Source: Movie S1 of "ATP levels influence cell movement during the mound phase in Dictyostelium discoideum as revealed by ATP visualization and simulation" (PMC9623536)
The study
The authors film the social amoeba Dictyostelium discoideum developing after starvation, when single amoebae gather into a multicellular body called a mound. They use fluorescent probes for ATP and cAMP, cell tracking and computer simulation to ask whether a cell's ATP level is related to how it moves.

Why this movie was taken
It is a reference recording of typical development, starting from a mound. It is a single greyscale transmitted-light view that looks like phase contrast, with no fluorescent marker shown. The strain is not stated for this movie; it is probably the wild-type strain Ax2 or a derivative. In the general protocol, cells are washed in phosphate buffer and spread on 1% agar. The printed clock runs from 00:00 to 05:37 over 338 frames, so one frame per clock unit; it is most likely hours:minutes (1 min per frame), though the caption does not say. Scale bar 200 µm.

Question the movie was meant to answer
How do the shape and position of a mound change over time during normal development?

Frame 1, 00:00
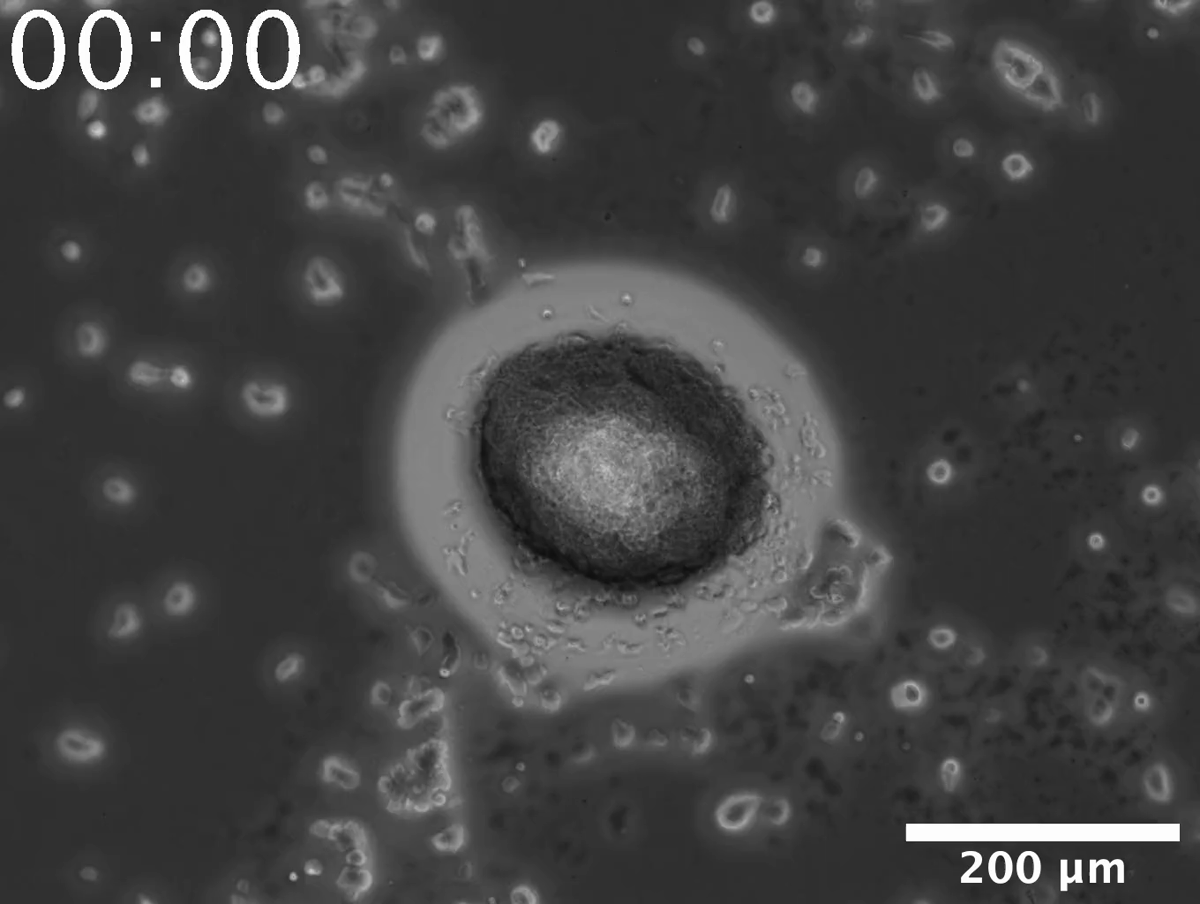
Starved Dictyostelium amoebae have gathered here into a mound, a compact aggregate about 210 by 180 µm that probably holds thousands of cells. From other work, starving cells relay pulses of extracellular cAMP, crawl up the waves by actin-driven motility, and bind one another through adhesion proteins. Inside the mound they differentiate into prestalk and prespore cells, usually while circulating, and prestalk cells sort to the top to form a tip. The tip then organises the mass into a finger that either falls over as a migrating slug or culminates directly into a fruiting body. Crawling costs ATP, so the study asks whether a cell's ATP level relates to how it moves; this unlabelled recording shows only the normal changes in shape and position.

Aggregation is nearly complete: the cells are packed into a rounded, finely textured mass whose thick margins look dark, with no projecting tip visible. Scattered amoebae lie at its foot, most of them along one side, within a smooth surround that is probably a film of fluid drawn up around the mound. Small clumps just outside may be remnants of incoming streams, while isolated cells farther away have not joined. A single frame cannot show whether the mound is rotating or still recruiting.

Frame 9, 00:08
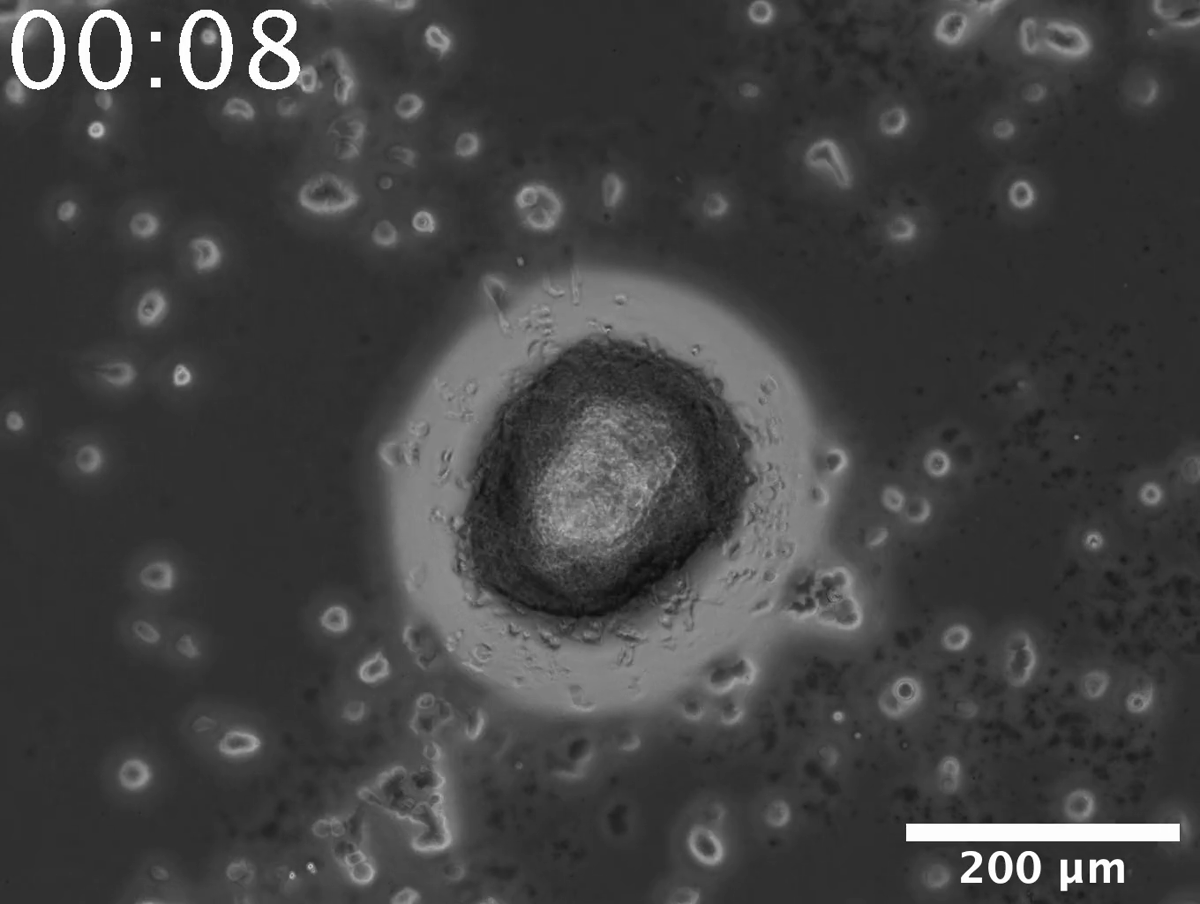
The mound is rotating as a mass: its long axis swings counterclockwise in this view through about 60-65°, or 8° per minute if the clock reads minutes, and a corner of its margin travels the same way. That is very roughly 15 µm/min at the edge, within the speed range of crawling amoebae. The cell-scale texture inside turns the same way at about 5-8° per minute, so cells really circulate and this is not only a travelling change of shape, though the outline may run somewhat ahead of them. In other Dictyostelium, cAMP waves propagate rotationally in loose mounds (PMC6345914); cells probably chemotax toward such waves while gripping their neighbours, using actomyosin force and therefore ATP. No cAMP is visible here.

The mound is still attracting amoebae. Partway through, a file of elongated cells stretches in from outside, reaching into the presumed fluid film, and more amoebae then lie between that entry point and the mound. The clumps at the border also loosen and change shape as cells move. No tip has appeared, and the mound's size has barely changed.

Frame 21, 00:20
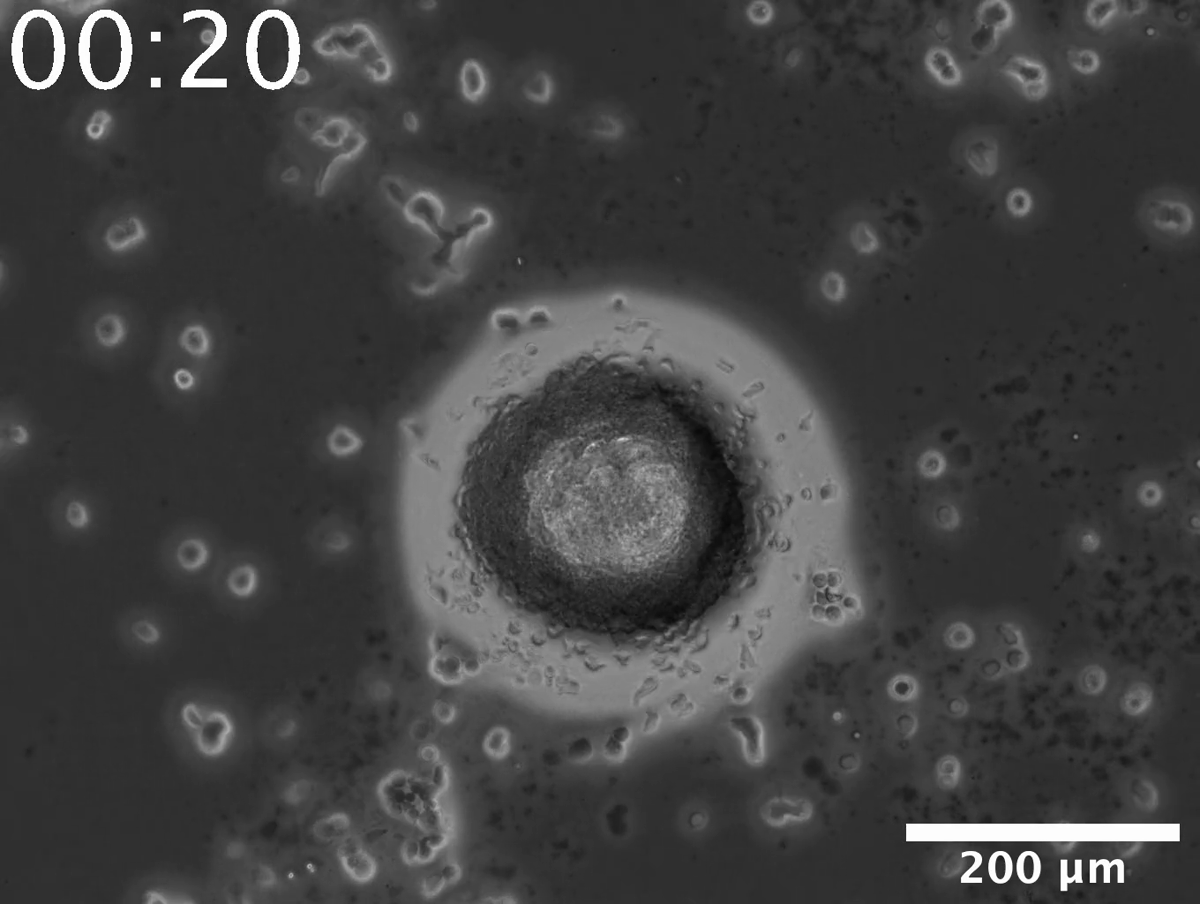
The mound goes on turning counterclockwise while its cells draw it into a rounder mass. The bulge at its lower end swings toward one side by about 00:18, and the outline as a whole turns at about 8° per minute, or some 14-15 µm/min at the edge if the clock reads minutes, the same pace as before. The cell-scale texture keeps turning with it at about 5-8° per minute. The bulge then fades into a nearly circular outline about 205-210 µm across. Adhesion and cortical actomyosin tension probably pull protruding cells back into line, while circulation shares them around the rim.

Recruitment continues: elongated amoebae cross the film's edge, and outside it several cells have linked into a branched group near the border, probably a short stream joined head to tail. The mound and its film also shift about 15 µm while specks on the agar stay put, so the aggregate itself moves slightly. The thinner-looking centre becomes rounder and mottled, but no tip is visible.

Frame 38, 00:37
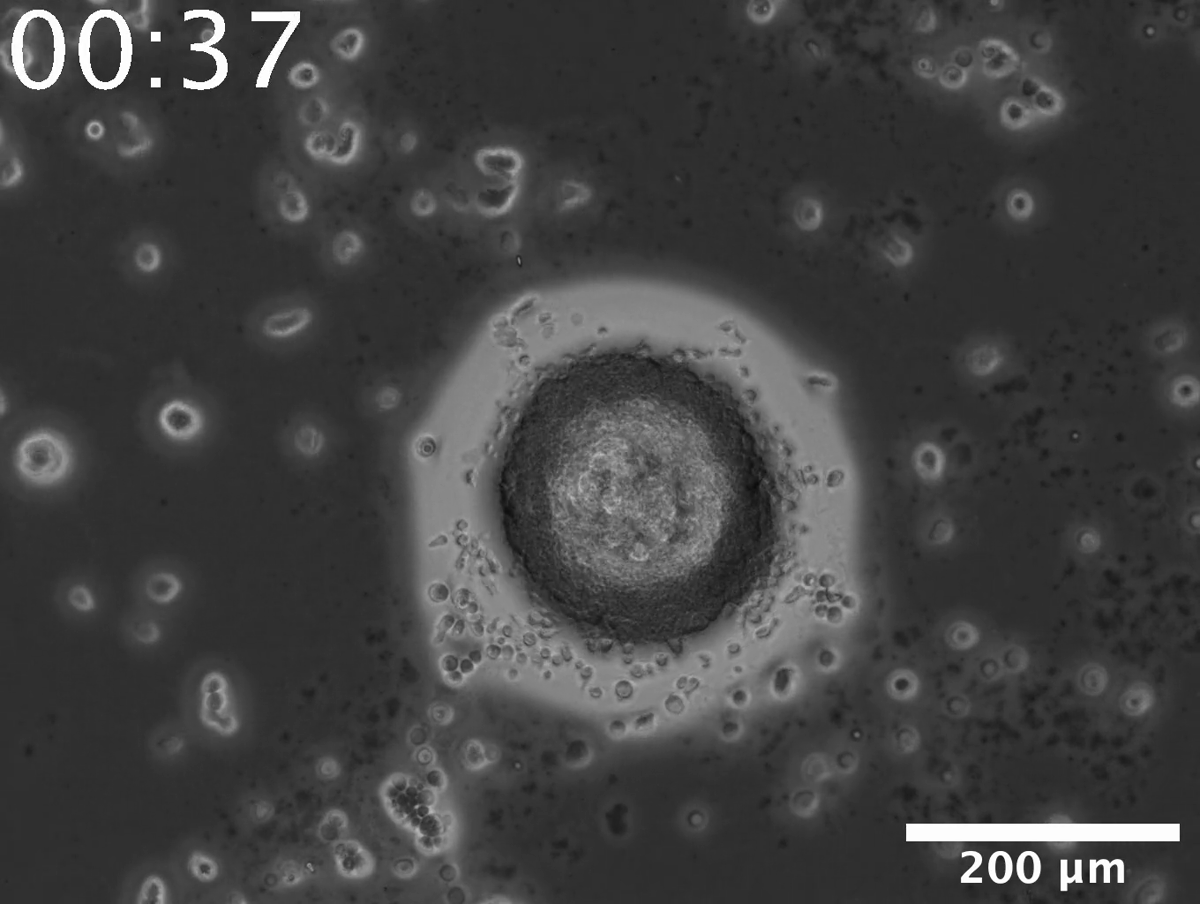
The mound keeps rotating, and the whole body has also begun to shift within its fluid film. Its outline turns oval again, and the long axis swings counterclockwise by about 75° between 00:26 and 00:34. If the clock reads minutes, the edge moves at about 15-20 µm/min, while the cell-scale texture turns the same way at about 5-8° per minute. By 00:37 the mound is compact and smooth-edged, with its centre displaced about 20-25 µm sideways. The film moves less, so cells probably exert unbalanced traction as they circulate. The thinner-looking centre widens, suggesting a change in the dome's profile, but no tip projects.

Recruitment continues: cells from the branched group reach the film, clump at its edge, then enter and loosen. On the side the mound is leaving, many cells in the film are now rounded, and a round-celled cluster on the opposite side hardly moves. These cells may be shed or poorly responsive to cAMP.

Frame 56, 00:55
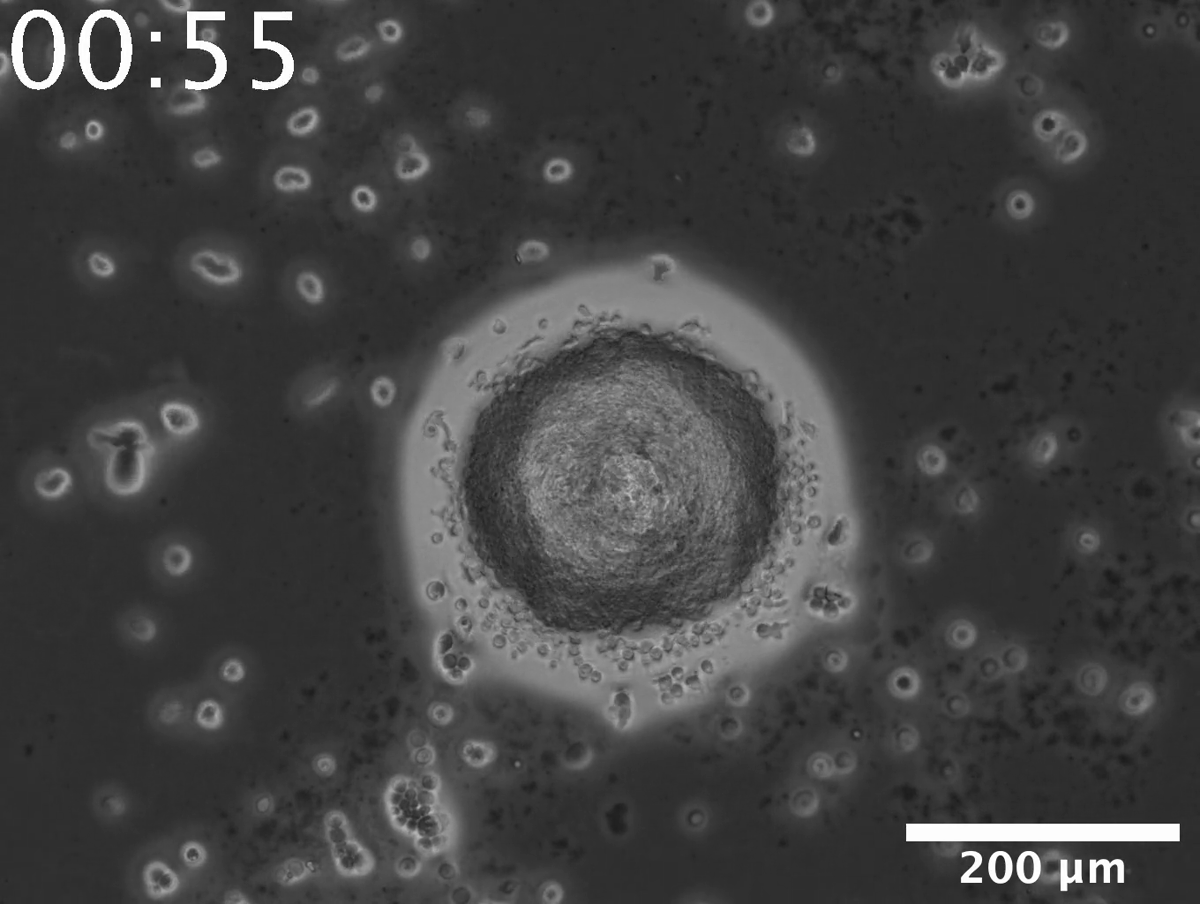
The mound's cells are organising into a clearer vortex while the mass spreads over a wider base. By 00:55 the texture in the thinner-looking region runs in rings around a small, mottled centre, where earlier it was irregular and lumpy. That fits cells aligning head to tail as they circulate. The texture itself turns counterclockwise at about 6-9° per minute if the clock reads minutes. A darker sector of the rim sweeps the same way faster, at about 12-13° per minute or some 20-25 µm/min, so a wave of contraction or thickness probably rides on the rotation.

The mound widens from roughly 200 by 210 to 230 by 220 µm, about a sixth more area. The few dozen cells seen arriving are probably too few to explain this in a mass of thousands, so the dome is probably flattening. Its centre shifts about 15 µm, so its displacement wanders.

Recruitment continues: a small clump enters the film around 00:46-00:49, then loosens. Many rounded cells still crowd the foot without clearly joining. The mottled centre might be the future apex, but no tip projects.

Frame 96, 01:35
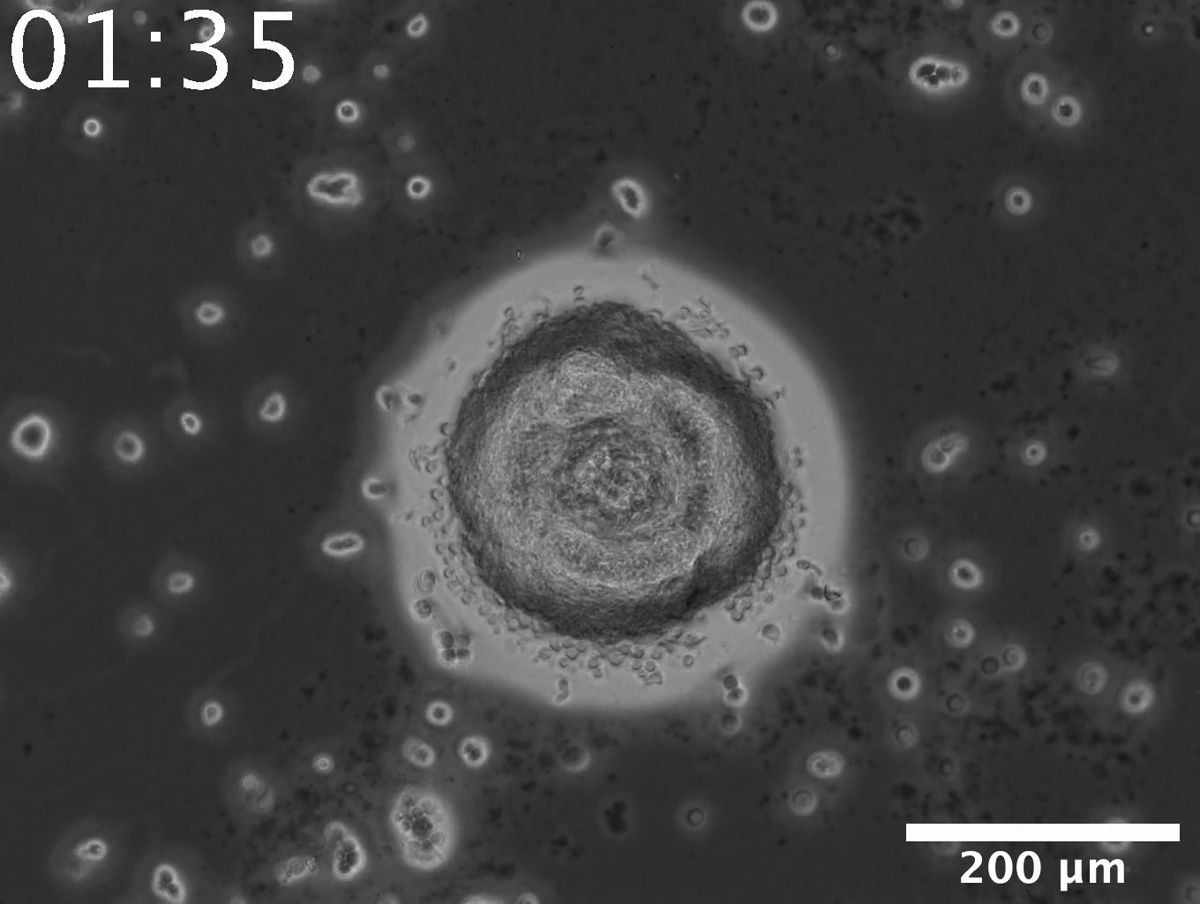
The mound's vortex turns fastest now, and its circulating mass becomes internally patterned while it spreads further. From about 00:55 to 01:15 the rim's bulges and the outer cell texture travel counterclockwise at about 11-14° per minute, some 20 µm/min if the clock reads minutes. By 01:15-01:35 the outer ring still turns at roughly 10-12° per minute, but the centre has slowed to about 4°, so the two shear past each other. Irregular dark patches appear around the mottled centre from about 01:02, form curved arcs by 01:22, and become rough concentric bands around a small hub by 01:35. The bands probably mark differences in thickness, packing or alignment. In other mounds, cAMP waves accompany moving optical bands (PMC6478855), but these arcs change too quickly between frames to be called waves. Prestalk sorting cannot be read without a marker.

The mound reaches about 245 µm across, and its thinner-looking interior widens while the dark margin narrows on most sides, which supports continued flattening. The rim bulges on one side and has a sharp notch on another by 01:35.

Elongated cells and a small clump reach the film around 01:02-01:15, and fewer rounded cells lie loose at the foot by 01:35; some have probably joined the rim. No tip projects.

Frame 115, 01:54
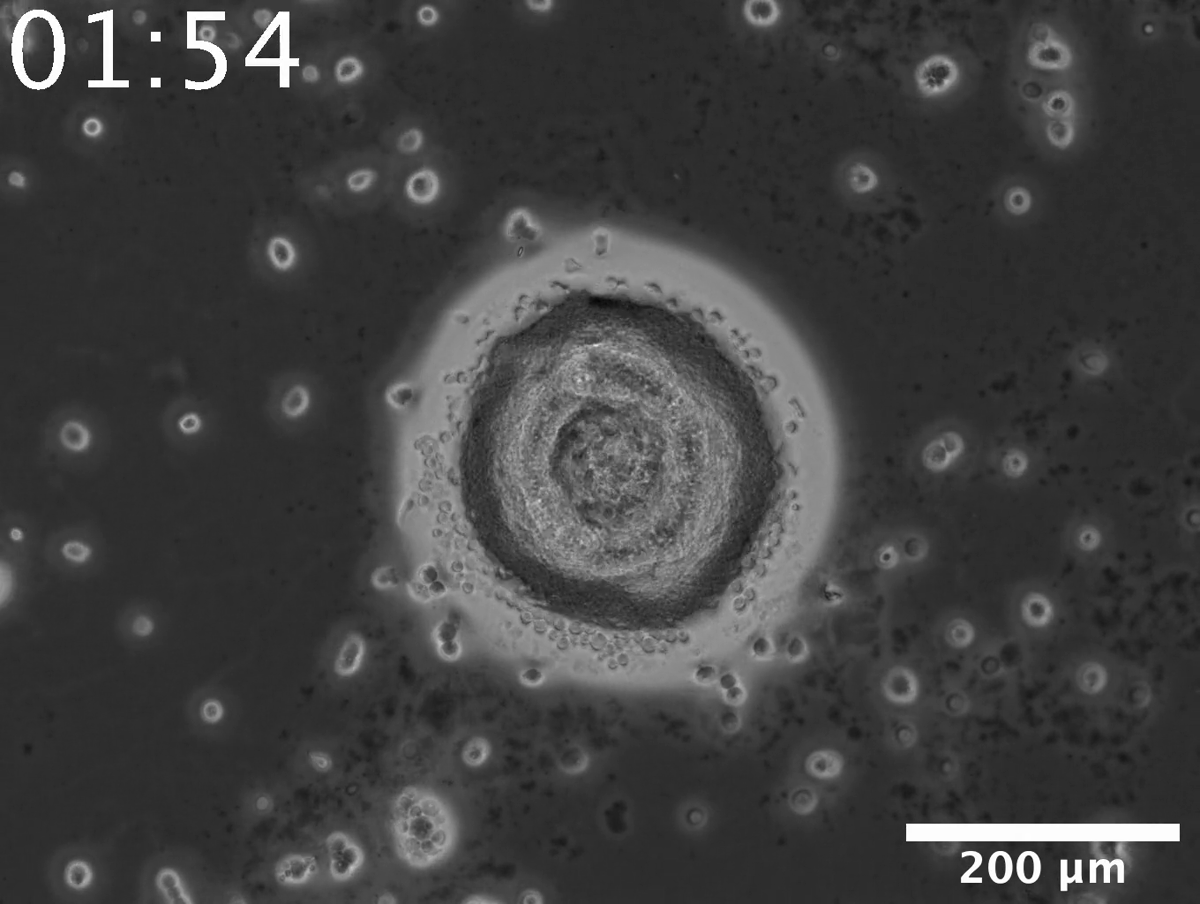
The mound's vortex is resolving into a central domain and a surrounding ring of circulating cells. The vague hub of 01:35 becomes by 01:54 a sharply edged, roughly round, mottled disc about 80 µm across, encircled by smoother bands. A curved edge first shows along one side at about 01:48, then most of the way round. The disc turns counterclockwise at only about 4-5° per minute if the clock reads minutes, while the ring's texture turns at about 7-9°, so the edge separates cells that move at different rates. It could be a forming apex; sorted prestalk cells are one possibility, but nothing projects and no marker identifies them.

The rim notch seen at 01:35 advances counterclockwise by about 40° in five or six minutes, very roughly 15 µm/min. A separate dark patch then crosses the top of the rim to the upper left between about 01:41 and 01:47, at roughly 25 µm/min. That is faster than the cell texture, so a travelling contraction or thickness wave may ride on the rotation.

Spreading has stopped: the mound narrows slightly to about 230 by 245 µm and its dark margin thickens on several sides, suggesting steeper flanks. A few cells still enter the film, while many rounded ones remain at the foot.

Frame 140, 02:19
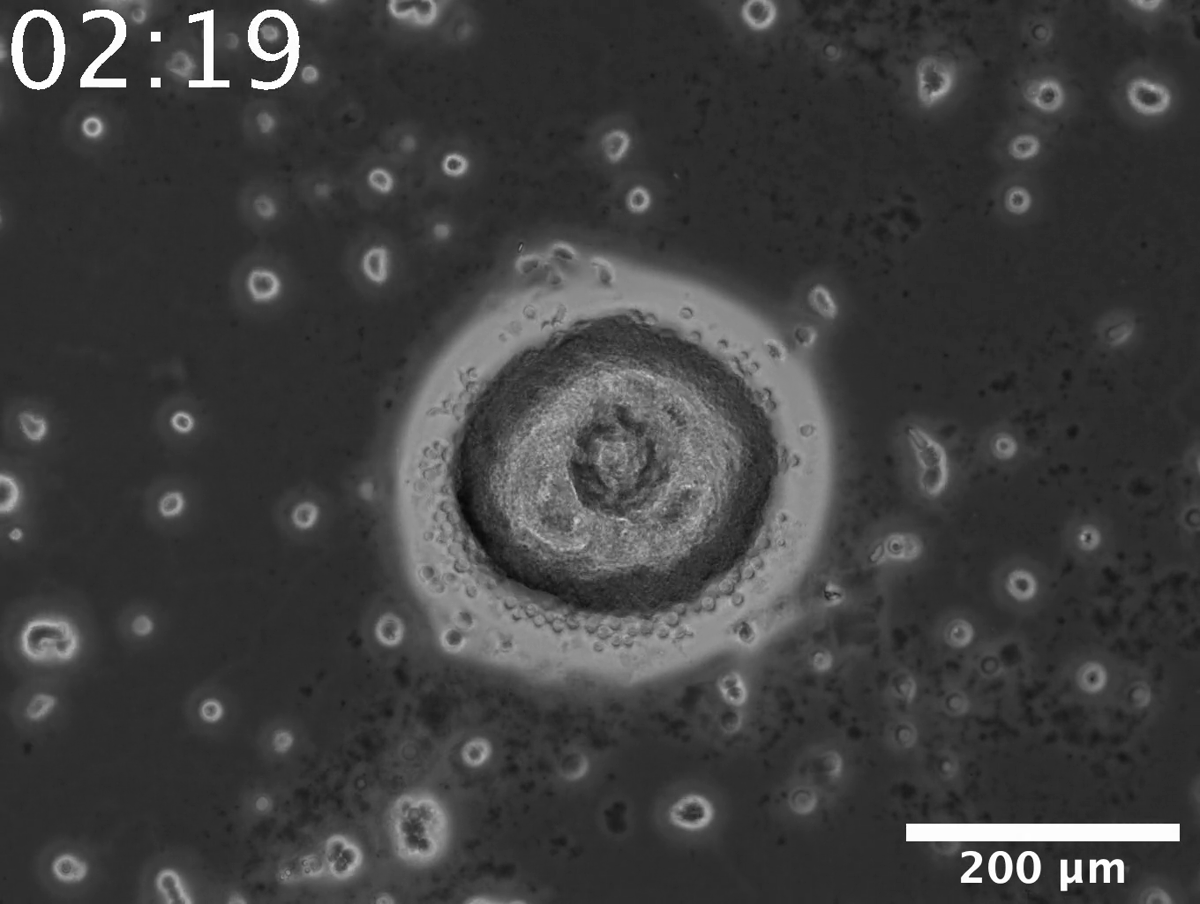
The mound's central domain is consolidating while the cells around it keep circulating. From about 01:58 the disc gains a darker border, first as a crescent along one side. By 02:15 that border is a lumpy, nearly closed ring around a paler core, and by 02:19 the disc has narrowed from about 80 to roughly 70 µm. Its cells are probably packing tighter or piling up against a steeper edge, as an early tip seen end-on might, but no side view or prestalk marker confirms this.

The dark corner on the rim travels counterclockwise from the top to near the bottom by about 02:11, a little under 20 µm/min if the clock reads minutes. Centre and ring turn in the same direction but not as one body: the disc's texture turns at about 3-4° per minute and the ring's at about 6-7°, so cells shear past each other across the border. Curved patches persist between them, suggesting uneven packing within the vortex.

The mound's footprint shrinks to about 235 by 220 µm, which fits steepening flanks. A few elongated cells still enter the film, but a row of rounded cells stays at the foot.

